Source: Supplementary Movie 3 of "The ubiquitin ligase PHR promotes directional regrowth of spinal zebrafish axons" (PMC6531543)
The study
The authors use a laser to cut the Mauthner axon, a large axon running along the ventral spinal cord, in living, anaesthetised zebrafish larvae. They image its regrowth on a spinning disc confocal microscope and test what candidate genes, including the ubiquitin ligase PHR (mycbp2), do in it.

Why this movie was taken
It shows the cytoskeleton at the tip of a regrowing Mauthner axon in a non-mutant sibling, the control for a companion movie of a phr mutant. Lifeact-GFP (green) labels F-actin; EB3-RFP (red) labels microtubules. Both are expressed through the Gal4-UAS system in the Mauthner neuron. Single panel with both colours merged. The printed clock runs from 0.0 to 9.5 min over 20 frames, about 0.5 min apart. For the matching figure, axons were cut at 5 days old and imaged 12 to 15 h after the cut; the movie is probably from the same set, but this is not stated. No scale bar is visible and the orientation is not stated.

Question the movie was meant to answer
How are F-actin and microtubules arranged in the growth cone of a regrowing non-mutant axon, and does its shape change over about 10 min?

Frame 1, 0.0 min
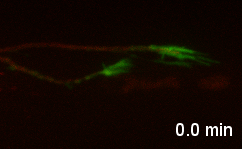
The Mauthner neuron is rebuilding a severed axon, and its regrowing tips have the layered cytoskeleton of growth cones. In growth cones generally, actin polymerises at the leading edge, pushing out filopodia and lamellipodia, while myosin draws the network rearward. Microtubules bundle in the shaft and end in the cone's centre, and a few pioneers follow actin bundles forward [PMC4485311]; a direction is consolidated when they do. PHR is known from other work to restrain DLK-type kinase signalling and to be needed for orderly growth cone microtubules, although whether it promotes or limits their assembly differs between systems [PMC4806438]. This sibling shows how the tip behaves with PHR intact.

Two processes are in view, each ending in a Lifeact-rich cone. They draw together toward the field's edge, which favours branches of one axon, but the junction lies outside the field and paired Mauthner axons remain possible. EB3 fills both shafts and continues into both cones. In the longer process it runs to the middle of the cone and stops well short of the filopodial tips. That cone is splayed into long, roughly parallel actin bundles pointing forward, with one short side spike. The other cone is a more compact brush, with EB3 brightest in its base and faint farther forward, and small actin spots along its shaft. Both look poised to explore, but one frame cannot show advance. The diffuse EB3-channel patches nearby are possibly severed distal axon or autofluorescence.

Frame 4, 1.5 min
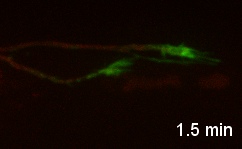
The longer process's growth cone is remodelling its actin in place rather than advancing. Over 1.5 min its F-actin thins at the base and gathers into a dense patch nearer the front, while the foremost filopodia reach about as far as before. The parallel bundles have partly merged, with short protrusions on the patch's upper edge. Polymerisation and bundling probably outpace disassembly at the front while older actin at the rear is dismantled, though drift in focus could contribute. The patch forms where the EB3 signal ends inside the cone, and by 1.0 min a bright EB3 spot lies within it. The actin may therefore be condensing around the microtubule ends, which creep slightly forward but have not entered the filopodia.

The slender actin strand beside this cone becomes more continuous, running back toward the other cone's tip. It may be a long filopodium of either cone; contact is unresolved.

The second cone also holds its position. Its basal spike shrinks, its brush separates into two lobes, and Lifeact becomes more continuous in the neck, suggesting local actin turnover without net outgrowth.

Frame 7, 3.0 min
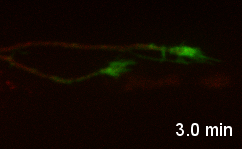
The longer process appears to be consolidating its growth cone base into shaft while the front holds its ground. Lifeact thins behind the actin patch, which tightens into a compact oval, leaving a narrow neck with EB3 and a small residual actin cluster behind it. In growth cones generally, neck actin is dismantled and the membrane narrows around bundled microtubules; that probably occurs here, although the foremost filopodia gain no ground. EB3 meanwhile reaches farther forward through the oval patch, so microtubules probably advance inside the cone while its outline stays put.

The cone's basal side spike strengthens into a bridge to the neighbouring actin strand, and a second link appears near the patch by 2.0 min, then blurs. The strand therefore more likely belongs to this cone, though overlap in depth is possible. Its front portion shortens and its rear fades slightly, so it is being remodelled too.

The second cone's lobes fill into a broader fan with a new downward protrusion and a slightly longer upper tip. Lifeact in its neck thins again, so the earlier continuity was transient. EB3 runs through the body of both cones but is not detectable in their filopodia.

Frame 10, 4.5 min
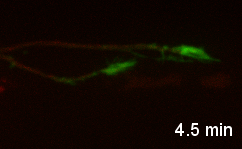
Microtubules advance through the longer process's growth cone while both cones draw spread actin into tapered, forward-pointing forms. In the longer process the dense F-actin shifts into the front half and forms a wedge that narrows into the leading filopodium, whose tip stays put. EB3 moves forward with the wedge, and by 4.5 min it nears the root of that filopodium. The EB3-free zone at the front is now only about half as long as at 0.0 min. The cone's rear edge also moves forward and the EB3-containing neck lengthens behind it, which supports the earlier idea that the base is becoming shaft.

The second cone changes shape more: by 4.0 min its lobes and downward protrusion have merged into one compact spindle with a similar reach, leaving only fine, faint filopodia on its upper side. EB3 runs along the spindle's axis to near its tip. Retraction of side protrusions and bundling of their actin could explain the new shape, perhaps helped by myosin, which is not labelled.

The bridge thins and the middle of the strand fades. Its rear segment now appears to join the longer process's shaft, strengthening the case that the strand belongs to that process.

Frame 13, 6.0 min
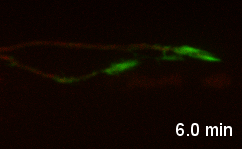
The longer process is reinforcing its leading projection with both actin and microtubules rather than extending it. F-actin fills the thin front filopodium by 5.0 min, then forms a thick, tapered spike by 6.0 min, while its tip holds almost the same position. EB3 enters this spike from 5.0 min as a narrow line running through the seam of the opening actin patch, and by 6.0 min it occupies the spike's rear half. Microtubules following the bundled actin would stiffen this direction and favour it for growth. The front third of the spike stays free of detectable EB3. Without net advance, actin assembly there may be balanced by rearward flow or disassembly.

The dense actin patch opens into an upper mass and a lower bundle leading into the spike. Lifeact keeps thinning along the neck except near the root of the bridge, where it brightens briefly, so the base-to-shaft transition has slowed at most.

The bridge persists, but the side strand retracts its front end and condenses near the bridge as its rear segment fades. The second cone loses its fine upper filopodia and shifts actin toward the front of its spindle without clear advance, while F-actin builds up at the bend of its shaft.

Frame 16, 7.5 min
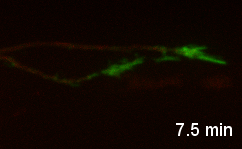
Both growth cones switch from compact, tapered forms back to exploring, and their leading projections now gain ground while the neighbouring structures move little. In the longer process, the thick spike thins into a straight, filopodium-like bundle as its tip advances steadily from 6.5 min. By 7.0 min a second, shorter actin projection splits from the upper mass. Assembly at the front probably now outpaces rearward flow, drawing bundled filaments into a longer, thinner protrusion. The forked tip may let the cone sample two directions.

The new ground is gained by actin: the front limit of EB3 does not move with the tip, and EB3 within the leading projection dims by 7.5 min without disappearing, while the new upper projection has no clear EB3. The projection that advances is nevertheless the one microtubules had already entered, so their arrival may have prepared it. Lifeact thins just behind this cone, exposing more of the EB3-containing neck.

The second cone extends its leading projection and regrows fine upper filopodia, with faint EB3 following along its axis. Along its shaft, the actin patch at the bend disperses and tiny side spikes appear. The bridge persists.

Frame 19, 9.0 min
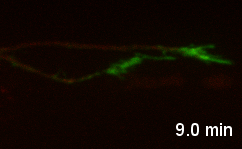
Both growth cones are moving their actin forward, and the longer process keeps extending both prongs of its fork. The upper prong lengthens and thins, and the lower one gains ground while the dense patch behind them spreads into its base. The cone's rear edge also moves forward, leaving an EB3-containing neck with little Lifeact. Front assembly thus probably still outpaces loss, while more base becomes shaft. EB3 strengthens again in the rear part of the lower prong by 8.5 min, and a fainter EB3 limb edges toward the base of the upper one. Microtubules thus probably favour the lower prong, while the outer part of each prong is actin alone.

The second cone thins the actin in its neck and rear and thickens its front into a blunter head. From 8.0 min, thin F-actin spans the gap between this head and the side strand, and by 9.0 min they look continuous. A new filopodium from this cone may have met the strand, or the strand may have regrown rearward. This weakens the assignment of the strand to the longer process alone, although overlap in depth could mimic contact. The bridge persists but dims.

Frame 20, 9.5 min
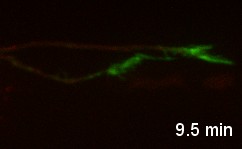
The longer process's growth cone reshapes its fork, and microtubules now appear to enter the base of both prongs. EB3 still fills the rear part of the lower prong and has become clearer at the base of the upper one, so the microtubule array seems to split as the actin did. The upper prong stops lengthening and becomes shorter and thicker, while the lower one holds or gains very slightly. F-actin thins in the patch behind them, separating the upper mass from the lower bundle, and faint Lifeact returns just behind the cone. Local disassembly or rearward flow probably offsets assembly in the upper prong. Neither prong has EB3 near its tip.

The second cone keeps its position and blunt head. Its continuity with the side strand persists, so a link is more plausible, but the strand's front end dims and pulls back slightly, and the bridge stays faint.

Across 9.5 min, this sibling's cones keep filopodial tips free of detectable EB3 while F-actin bundles, splits and retracts there. EB3 first advances deep into the longer cone behind a nearly stationary tip; the tip then gains ground from about 6.5 min. Cone shape therefore changes within minutes around a forward-moving microtubule core, although one movie cannot show what PHR contributes.

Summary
The Mauthner neuron extends two regrowing processes, each with EB3 signal running through the shaft into the growth cone and F-actin extending beyond it. Actin assembly, bundling and loss probably reshape each tip around an advancing microtubule core. In the longer process, splayed bundles (0.0 min) gather into an oval patch with a narrow neck (3.0 min), then a thick tapered spike (6.0 min). Its foremost tip holds position until about 6.0 min, yet EB3 moves forward inside the cone throughout that time and enters the spike by 5.0 min, shrinking the EB3-free front to about a third of its first length. From 6.5 min the tip advances and the cone forks (7.0–7.5 min), while the EB3 front stays nearly still, so the EB3-free zone lengthens again. This late gain is mostly growth, since the neighbouring patches shift far less. EB3 lies in the base of the lower prong and, by 9.5 min, of the upper one. The cone's rear edge also moves forward, leaving an EB3-containing neck, probably as base becomes shaft. The second cone changes from brush to lobes, fan (3.0 min), spindle (4.0–6.0 min), a longer exploring tip (7.5 min), and a blunt head apparently continuous with the side strand (9.0–9.5 min); its front and internal EB3 also move forward.

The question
F-actin dominates the cone's edges and all its projections. EB3 fills the shaft, runs through the cone body and enters the rear part of the leading projection (6.0 and 9.5 min), but is not detectable in the filopodial tips. Cone shape clearly changes within 10 min (0.0, 3.0, 6.0, 7.5 and 9.5 min). The movie answers the shape question clearly for these two cones and the arrangement fairly well. EB3 marks growing microtubule ends best, yet here it gives a dim, continuous signal. Some may be unbound protein, no comets can be followed at 0.5 min intervals, and sparse microtubules in filopodia cannot be excluded. One larva cannot define normal variation, and the effect of PHR needs the mutant comparison.

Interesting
1. EB3 enters the spike of the longer process at about 5.0 min, before its tip advances from 6.5 min, whereas the upper prong extends first (7.0–9.0 min) and gains clear EB3 only by 9.5 min. Microtubule entry may prepare one direction for growth but is not needed to start a protrusion. The order in this cone is fairly certain, its cause is not. Imaging every few seconds with a microtubule lattice marker, and locally blocking microtubule growth, would test this.

2. The side strand bridges to the longer process (3.0–6.0 min), then appears continuous with the second cone (8.0–9.5 min). It carries no visible EB3, as expected of a filopodium. The processes may be touching, perhaps to bundle together or recognise each other. The changing continuity is fairly certain, but true contact is uncertain. Three-dimensional stacks with a membrane marker, ideally with each process labelled differently, could separate contact from overlap.

3. Lifeact patches form and disperse at the second shaft's bend, with small spikes nearby (6.0, 7.5 and 9.5 min). They could be sites of attempted branching or actin turnover on a curved shaft. Moderate confidence in the patches, low in branching. Imaging for hours, with faster EB3 imaging to see whether microtubules enter the spikes, would distinguish these.

